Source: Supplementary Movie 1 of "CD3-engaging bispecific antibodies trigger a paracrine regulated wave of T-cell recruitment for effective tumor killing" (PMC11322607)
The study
The authors print clusters of human HER2+ BT474 breast cancer cells (tumoroids) into collagen gel in 96-well plates, add healthy-donor human T-cells and bispecific antibodies on top of the gel, and image them by automated confocal microscopy. The antibodies bind CD3 on T-cells with one arm and HER2 on tumor cells with the other; arms differ in affinity or epitope.

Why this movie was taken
To compare two antibodies that share the same high-affinity CD3 arm and HER2 epitope but differ in HER2 affinity, both at 0.1 µg/mL. Left: high-affinity HER2 arm (Herceptin). Right: low-affinity HER2 arm (LbD2). Blue, tumor nuclei (Hoechst); green, T-cells (CellTracker CMFDA); red, propidium iodide, labelling dead cells. Each frame is a maximum projection of a confocal stack (10 µm spacing), one per hour, from day 2 to day 5 after adding T-cells and antibody; the printed clock runs 0 to 71 h from the start of imaging. The scale bar is not given for the movie (100 µm in the matching figure).

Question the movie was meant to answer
How do T-cell numbers at the tumoroid and tumor cell viability change over time, and does this differ with HER2 affinity?

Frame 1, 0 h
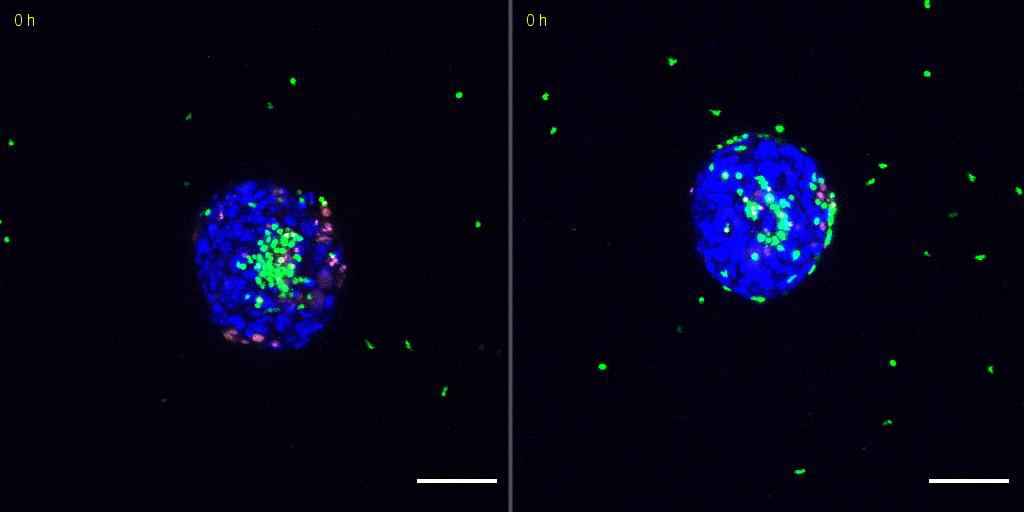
Each tumoroid is a compact ball of HER2-overexpressing BT474 cells held in collagen, and T-cells added on top must crawl through the matrix to reach it. The bispecific antibody then bridges CD3 on the T-cell to HER2 on the tumor cell, forcing an immune synapse whatever the T-cell's own receptor recognizes. In other work, such synapses trigger perforin and granzyme release, killing the target, and cytokine secretion and proliferation that can amplify the attack. With the CD3 arm and HER2 epitope held constant, the comparison asks whether tighter HER2 binding changes T-cell accumulation and killing.

Two days in, T-cells have already reached both tumoroids, while others remain scattered in the gel, some elongated as migrating cells often are. With the high-affinity arm, many T-cells form one dense cluster over the tumoroid's middle; with LbD2 they are spread more widely, in a central arc and flattened along the rim. The projection cannot tell whether the central cells sit on top or have infiltrated. Both tumoroids remain largely intact, with packed nuclei, but propidium iodide already marks cells whose membranes have failed, more of them in the high-affinity tumoroid, mainly near its edge. Killing has probably begun, although some death may predate T-cell contact.

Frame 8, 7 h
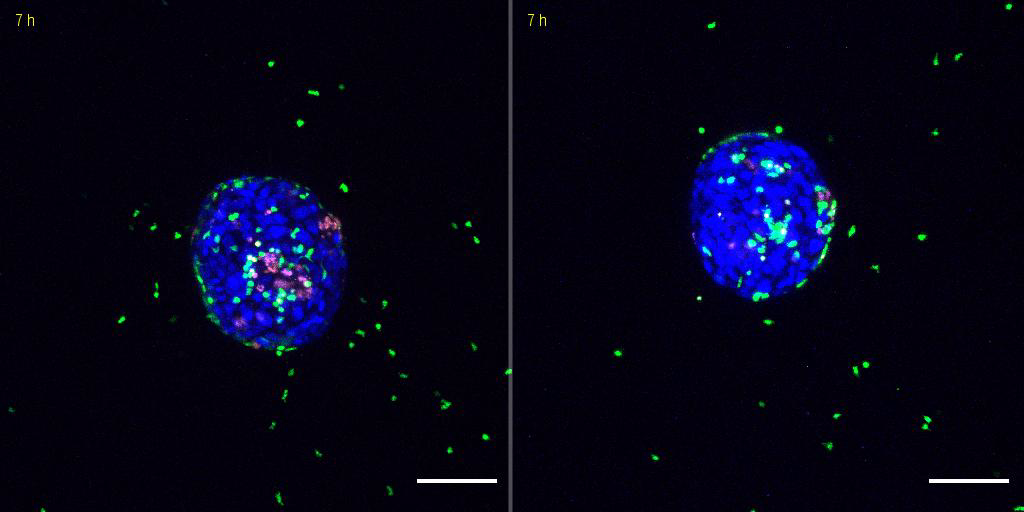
With the high-affinity arm, the T-cell cluster breaks up around the cells it has probably killed. A propidium iodide-positive patch becomes plain within the cluster by 1 h and widens until about 6 h, while the T-cells open into a loose ring around it and spread over the tumoroid. This fits T-cells killing targets they contact, then releasing them and moving to live neighbours, as serial killers do elsewhere. Not all of it is new death: faintly stained cells already lay beside the cluster at 0 h and become part of the patch, and the departing T-cells may have uncovered others. Stained cells at the lower rim meanwhile fade, so the overall toll rises only modestly.

More T-cells now flatten along this tumoroid's rim, and those crawling in the nearby gel more than double, so new cells are probably still arriving, perhaps drawn by chemokines from activated T-cells. With LbD2, the central T-cells gather by 1–2 h, then loosen, and others line the upper rim. Yet dead-cell signal on the tumoroid does not grow and the gel population rises little, so contact alone has not yet produced comparable killing. One stationary T-cell just below this tumoroid steadily gains propidium iodide while keeping its dye, so at least one T-cell dies without having killed visibly.

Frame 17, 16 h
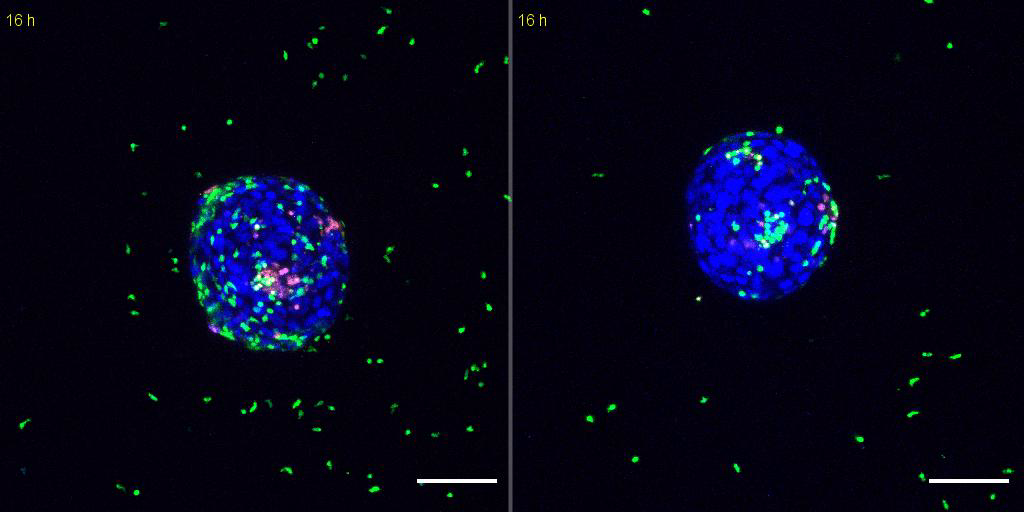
With the high-affinity arm, T-cell recruitment now outpaces visible killing. T-cells accumulate fastest from about 12 h, forming a thick, nearly continuous layer along the tumoroid's left and lower rim, while more crawl through the surrounding gel. This fits positive feedback, in which engaged T-cells attract more; in other 3D tumor cultures they do so through CCL3 and CCL4 (PMC7669268). Division could contribute, but none is resolved here. The central propidium iodide patch stops widening and becomes more compact, perhaps as dead cells collapse or are pushed together. T-cells reoccupy its edge, so the earlier clearing was not simply a one-way departure. New small dead spots appear at the crowded rim, where the outline turns uneven, suggesting that attack is starting there too.

With LbD2, T-cells regather into a compact central cluster that persists from about 12 h, with smaller groups just inside the upper rim and on the right rim. The rest thin out, mainly along the upper rim, so T-cell coverage falls by nearly a fifth over this interval instead of growing. Dead-cell signal hardly changes and the nuclei remain packed. The clustered T-cells can therefore hold their place without obvious killing, probably because weaker HER2 binding gives fewer effective bridges per synapse.

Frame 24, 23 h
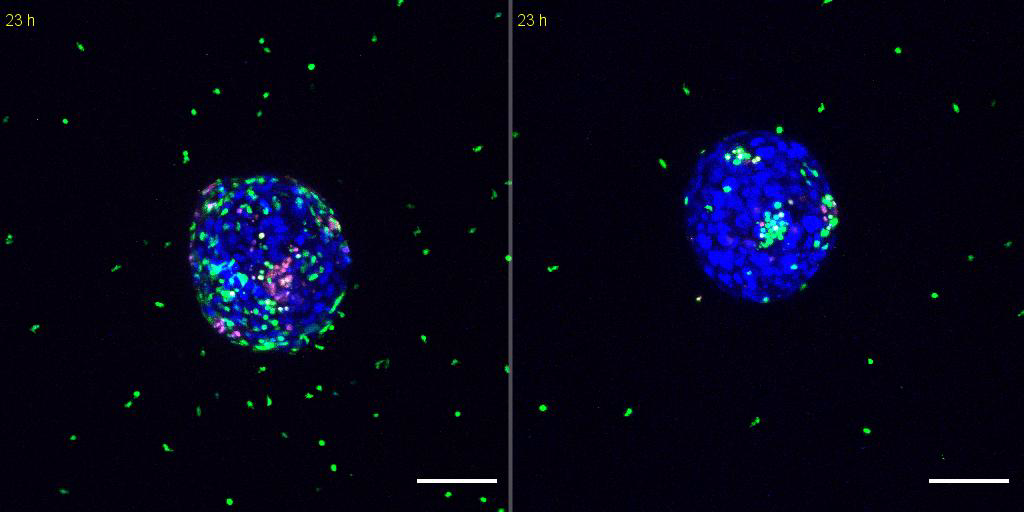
With the high-affinity arm, T-cells shift from massing at the rim to engaging tumor cells across the tumoroid. A new cluster assembles between the dead patch and the left rim from about 18 h and is dense by 20 h; the left-hand rim layer then thins after about 20 h while the lower one persists, and T-cells become more evenly spread. The cluster forms over nuclei that were already bright by 13 h and brighten a little further, perhaps chromatin condensing in early apoptosis or simply packing closer, but the site has not clearly taken up propidium iodide. The old dead patch loses most T-cells from its left edge and narrows, fitting a move toward live targets. Small round bodies carrying both T-cell dye and propidium iodide may be dying T-cells or overlaps in projection. Dead signal spreads modestly at the lower-left rim by 23 h.

With LbD2, T-cells hold the central cluster plus the smaller groups near the top and right rim. T-cell coverage declines slightly, and the little dead-cell signal fades, consistent with stable contacts that still kill inefficiently.

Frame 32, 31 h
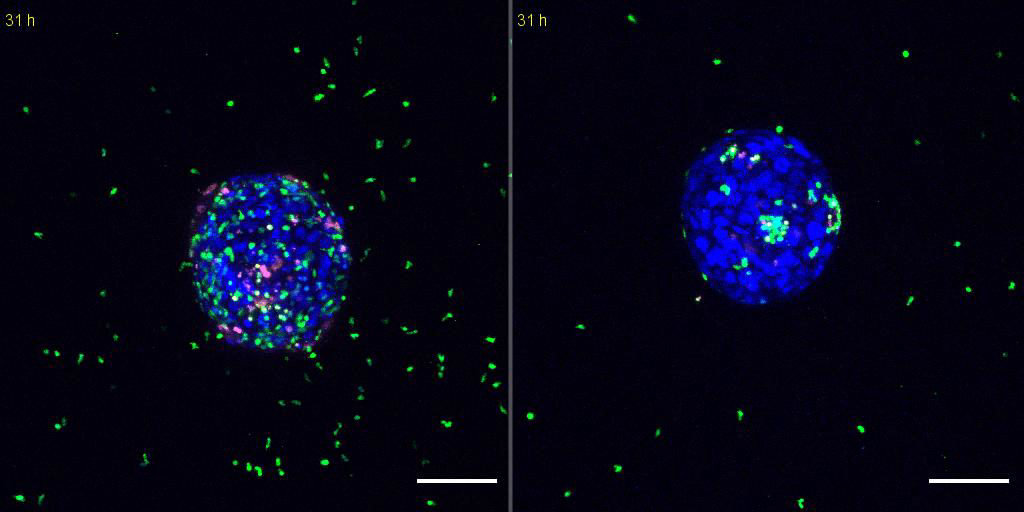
With the high-affinity arm, the attack becomes dispersed, with T-cells engaging targets across the whole tumoroid while death appears at several sites. The left-hand T-cell cluster persists to about 28 h, then loosens by 31 h without leaving a clear propidium iodide patch, which weakens the idea that the bright nuclei there were entering apoptosis. The central dead patch splits into smaller pieces from about 26 h, probably as corpses fragment and T-cells push between them. Dead signal strengthens along the top and later the lower-right rim. T-cells on the tumoroid have stopped increasing after about 24 h, although they remain many, whereas those in the gel still rise. Some are dim, which could reflect dye diluted by division or simply depth. The tumoroid itself has almost stopped enlarging, well before most of its cells stain, perhaps because cytokines arrest tumor growth: medium from such co-cultures blocks BT474 proliferation in other work (PMC11967296).

With LbD2, T-cells keep the same central, top and right-rim groups, and a few small new groups form by 31 h, but total T-cell coverage edges down, so these are probably relocating cells. Tumor nuclei stay packed, the tumoroid keeps enlarging and death does not rise.

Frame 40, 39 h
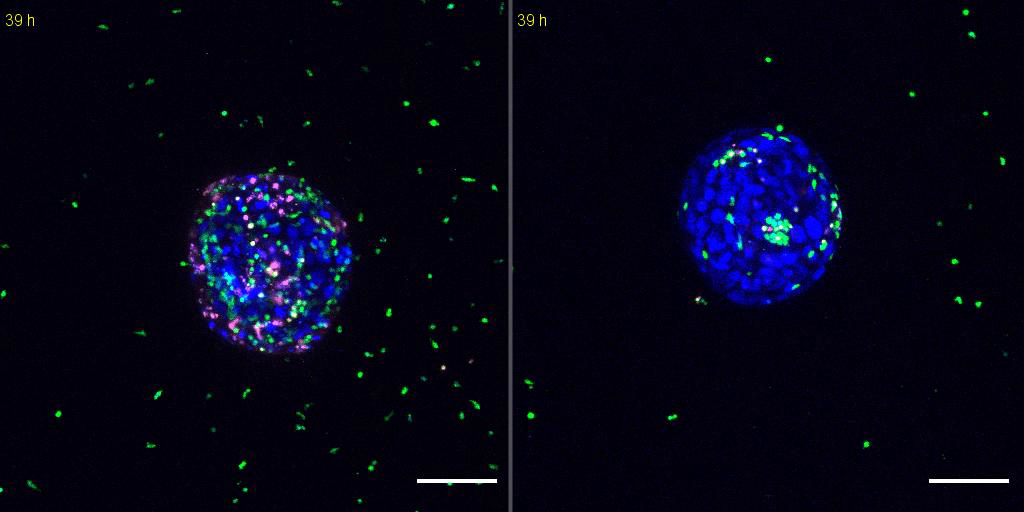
With the high-affinity arm, killing now catches up with recruitment. Propidium iodide-positive cells multiply at separate sites, most clearly from about 36 h, when a band of them appears beneath the upper rim and more follow along the left and lower rims, while the old central corpses remain as compact fragments. This fits many independent T-cell attacks rather than one spreading front, with a lag because membranes fail only late in apoptosis. T-cell numbers turn from plateau to decline: coverage of the tumoroid falls by about a fifth from 31 to 39 h, and the gel population peaks near 34 h before starting to fall. Dye dilution by division, dye loss, departure or death could each contribute, although stationary T-cells keep their dye for many hours. Dead bodies out in the gel from about 36 h, one still carrying T-cell dye, suggest that some T-cells are dying. T-cells also regather over the left-centre bright nuclei from about 33 h, so that site was not abandoned.

With LbD2, T-cells hold the central cluster, while the right-rim group loosens into a string of flattened cells. Tumor nuclei stay large and dead-cell signal does not rise, so sustained contact still brings little killing.

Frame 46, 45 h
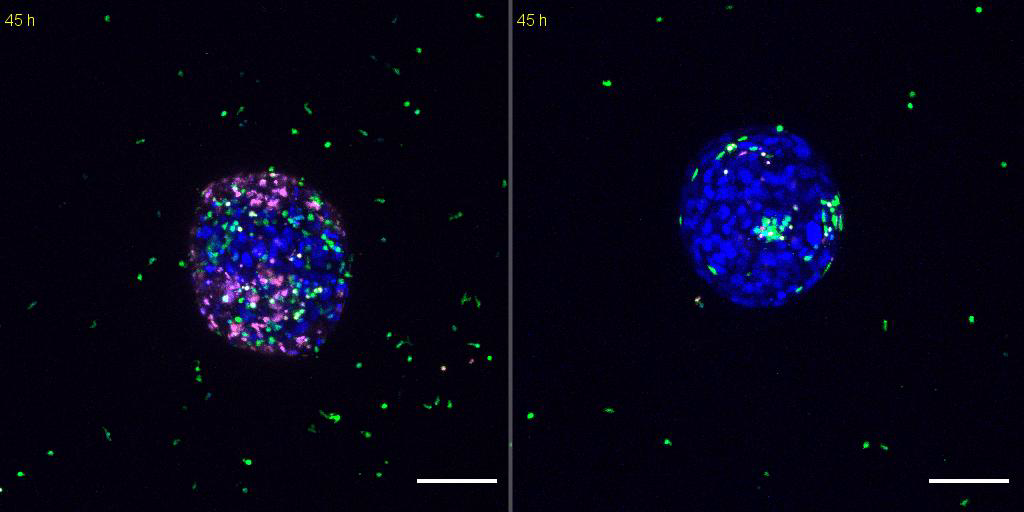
With the high-affinity arm, scattered killing now merges into broad zones of death. Propidium iodide-positive cells fill in fastest between 40 and 43 h, joining the old central corpses to those along the left and lower rim, while the upper band thickens. The left-centre nuclei that T-cells had covered since about 20 h lie in this zone and stain abruptly, with the dead area there tripling between 41 and 42 h. Such synchrony suggests neighbours attacked together reach membrane failure together. The long delay argues against apoptosis having begun when the T-cells first arrived; renewed attack after they regathered is likelier. A middle band of tumor cells remains largely unstained. T-cells thin out further over the dead left side and persist mainly to the right and between the dead zones, fitting departure from spent targets, though T-cell death or dye loss could contribute. The tumoroid keeps its overall size, so corpses are not being cleared quickly.

With LbD2, T-cells keep the central cluster and draw the right-rim string back into a tight group, with others flattened along the upper rim. Death remains confined to small spots, so these long contacts still kill few tumor cells.

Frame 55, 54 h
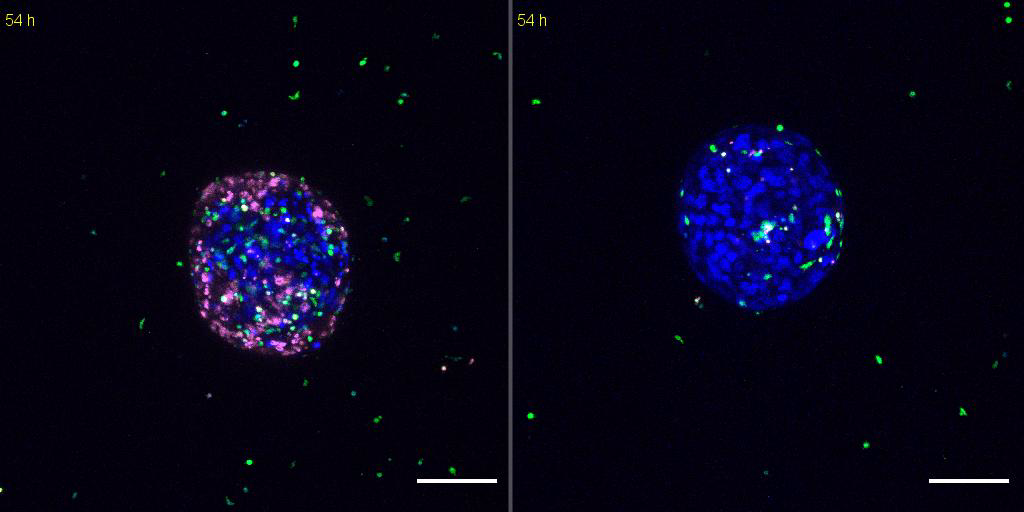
With the high-affinity arm, death consolidates into a shell around a largely unstained interior. Propidium iodide-positive cells now line the top, left and lower rims almost continuously, and more stain along the upper right by 54 h. Tumor cells in the middle and right stay largely unstained although T-cells lie among them, so they may be targets still short of membrane failure, or lie where fewer effective synapses form. The pace has slowed since 42–45 h, perhaps because effectors are running down: the gel holds about half as many T-cells as at 45 h, and more of those on the tumoroid are round, some carrying both dyes. One dim, stationary cell below the tumoroid takes up propidium iodide by 54 h, supporting some T-cell death, though exhaustion cannot be judged here.

With LbD2, T-cells abandon or die in the central cluster, which shrinks from about 48 h to a small knot with a few dead spots, and the upper-rim group thins, so T-cell coverage drops by about a third in nine hours. Tumor nuclei stay packed, so losing T-cells did not follow from eliminating their targets.

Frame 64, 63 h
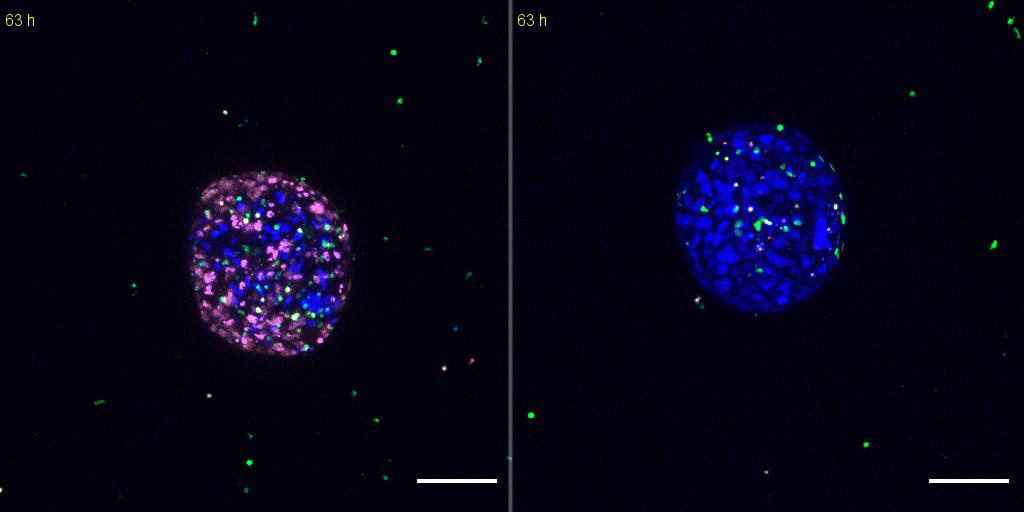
With the high-affinity arm, death breaks through the shell into the interior in a second surge. Propidium iodide-positive cells gather near the centre from about 57 h, and more stain singly or in small clumps through the middle, fastest from about 60 h, leaving live-looking nuclei in islands, notably at the left edge and lower right. The rim changes much less. This happens as T-cells dwindle on the tumoroid and in the gel, so many of these cells were probably hit earlier and are only now losing membrane integrity. Remaining T-cells or toxic cytokines could contribute: interferon-gamma and TNF from such co-cultures kill tumor cells without contact in other work (PMC11967296). A stationary T-cell above the tumoroid gains propidium iodide at about 61 h while keeping its dye, so T-cell death accounts for some of the loss.

With LbD2, the central knot breaks into scattered single T-cells by about 60 h, and the right-rim group shrinks to a short string of flattened cells. Tumor nuclei remain almost entirely unstained, while a dim, stationary cell in the gel also takes up propidium iodide, so effectors probably decline even without extensive killing.

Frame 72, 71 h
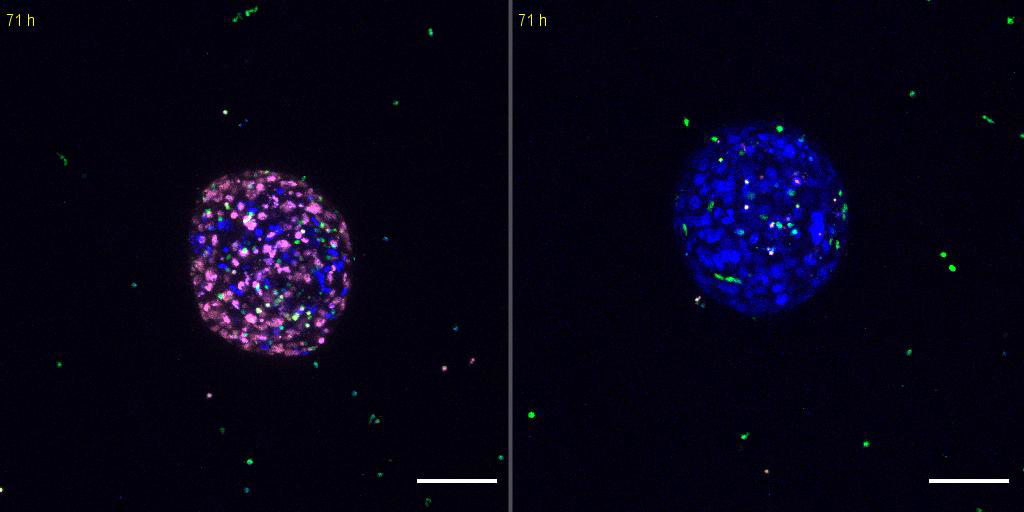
With the high-affinity arm, killing nears completion as the surviving islands give way. More tumor cells take up propidium iodide through the centre and right, the compact lower-right island breaks up by about 64–66 h, and unstained nuclei remain mainly as a strip along the right edge and small groups elsewhere; by 71 h roughly five in six of the nuclei that can be resolved are stained. This scattered filling-in, while T-cells dwindle, fits delayed membrane failure in cells already hit, perhaps with continued attack by those remaining. Several lower-right bodies carry both dyes, so T-cells are probably dying there too. Yet elongated T-cells still move through the gel, so not all effectors are spent. The corpses keep the tumoroid's overall size and shape.

With LbD2, T-cells remain few and keep relocating, several still line the right rim, and dead spots stay small. Tumor nuclei stay packed and no more than about a tenth of the resolved bodies are stained, while the tumoroid is still enlarging. In this pair, stronger HER2 binding thus accompanied greater T-cell accumulation, then extensive killing and effector loss; weaker binding produced contact, a slow T-cell decline and no comparable damage.

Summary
The bispecific antibodies tether T-cells through CD3 to HER2 on BT474 tumor cells, which can trigger killing regardless of T-cell specificity. At 0 h, two days after addition, T-cells have reached both tumoroids. With the high-affinity arm, T-cells first cluster centrally, then open around a dead patch by about 7 h. They mass along the rim by 16 h and spread over the tumoroid, peaking there at about 20–24 h and in the gel near 34 h. Propidium iodide-positive tumor cells multiply at separate sites from about 36 h, merge into broad zones at 40–43 h, form a peripheral shell by 54 h and fill much of the interior in a second surge from about 60 h. T-cells meanwhile decline, some dying. With LbD2, T-cells hold a central cluster and smaller groups from about 12 to 48 h, but their total falls slowly from the start and faster afterward, and most tumor cells never stain. Delayed membrane failure probably explains why death lags behind T-cell accumulation.

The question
The movie answers clearly for this pair, but only partly in general. With high HER2 affinity, T-cell coverage of the tumoroid dips as the first cluster opens, roughly doubles by 20–24 h, declines slowly to about 36 h, then falls to about a tenth of its peak. The stained share of resolved nuclei stays near one-fifth or less through 16 h, reaches about 0.4 at 39 h, 0.6 at 45–54 h and over 0.8 at 71 h. With LbD2, T-cell coverage has fallen by about a third at 16 h, half at 48 h and five-sixths at 71 h, while no more than about a tenth of nuclei stain; compare 16, 39, 54 and 71 h. In the paper's second movie, too, the antibody that gathers T-cells shows death only after T-cells approach their peak, and they fall as death spreads. Here the high-affinity tumoroid already had more death at 0 h, the first two days are unseen, and there is one tumoroid per arm without a no-antibody control; in the same model elsewhere, T-cells or antibody alone caused neither accumulation nor death (PMC11967296). Coverage undercounts clustered, dim or propidium iodide-positive T-cells, though stationary T-cells keep most of their dye, so fading alone does not explain the losses.

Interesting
1. The LbD2 tumoroid enlarges throughout, its projected area growing by about a third, while the high-affinity one gains about 12% by 18–20 h and then nearly stops, long before most cells stain. Strong engagement may arrest tumor proliferation before it kills, and interferon-gamma is a candidate, since medium from such co-cultures blocks BT474 growth (PMC11967296). I am confident of the sizes, less of the cause, since loosening or swelling could contribute. Test with EdU labelling, three-dimensional volumes, cytokine blockade and antibody-free controls.

2. LbD2 T-cells stay clustered for more than a day without comparable killing, while their total number drifts down. They may adhere without forming lytic synapses, or sit above the tumor cells. I am confident of the clustering, not the mechanism. Test with finer z-sections, calcium reporters, and perforin and CD107a staining.

3. With the high-affinity arm, death keeps spreading after T-cells dwindle, in two surges (40–43 h and from about 60 h). Earlier hits may mature slowly, cytokines may kill neighbors, or dye-diluted T-cells may still be attacking. Confidence is moderate. Test with a caspase reporter, genetically labelled T-cells, T-cell removal at about 40 h, and combined interferon-gamma and TNF blockade.

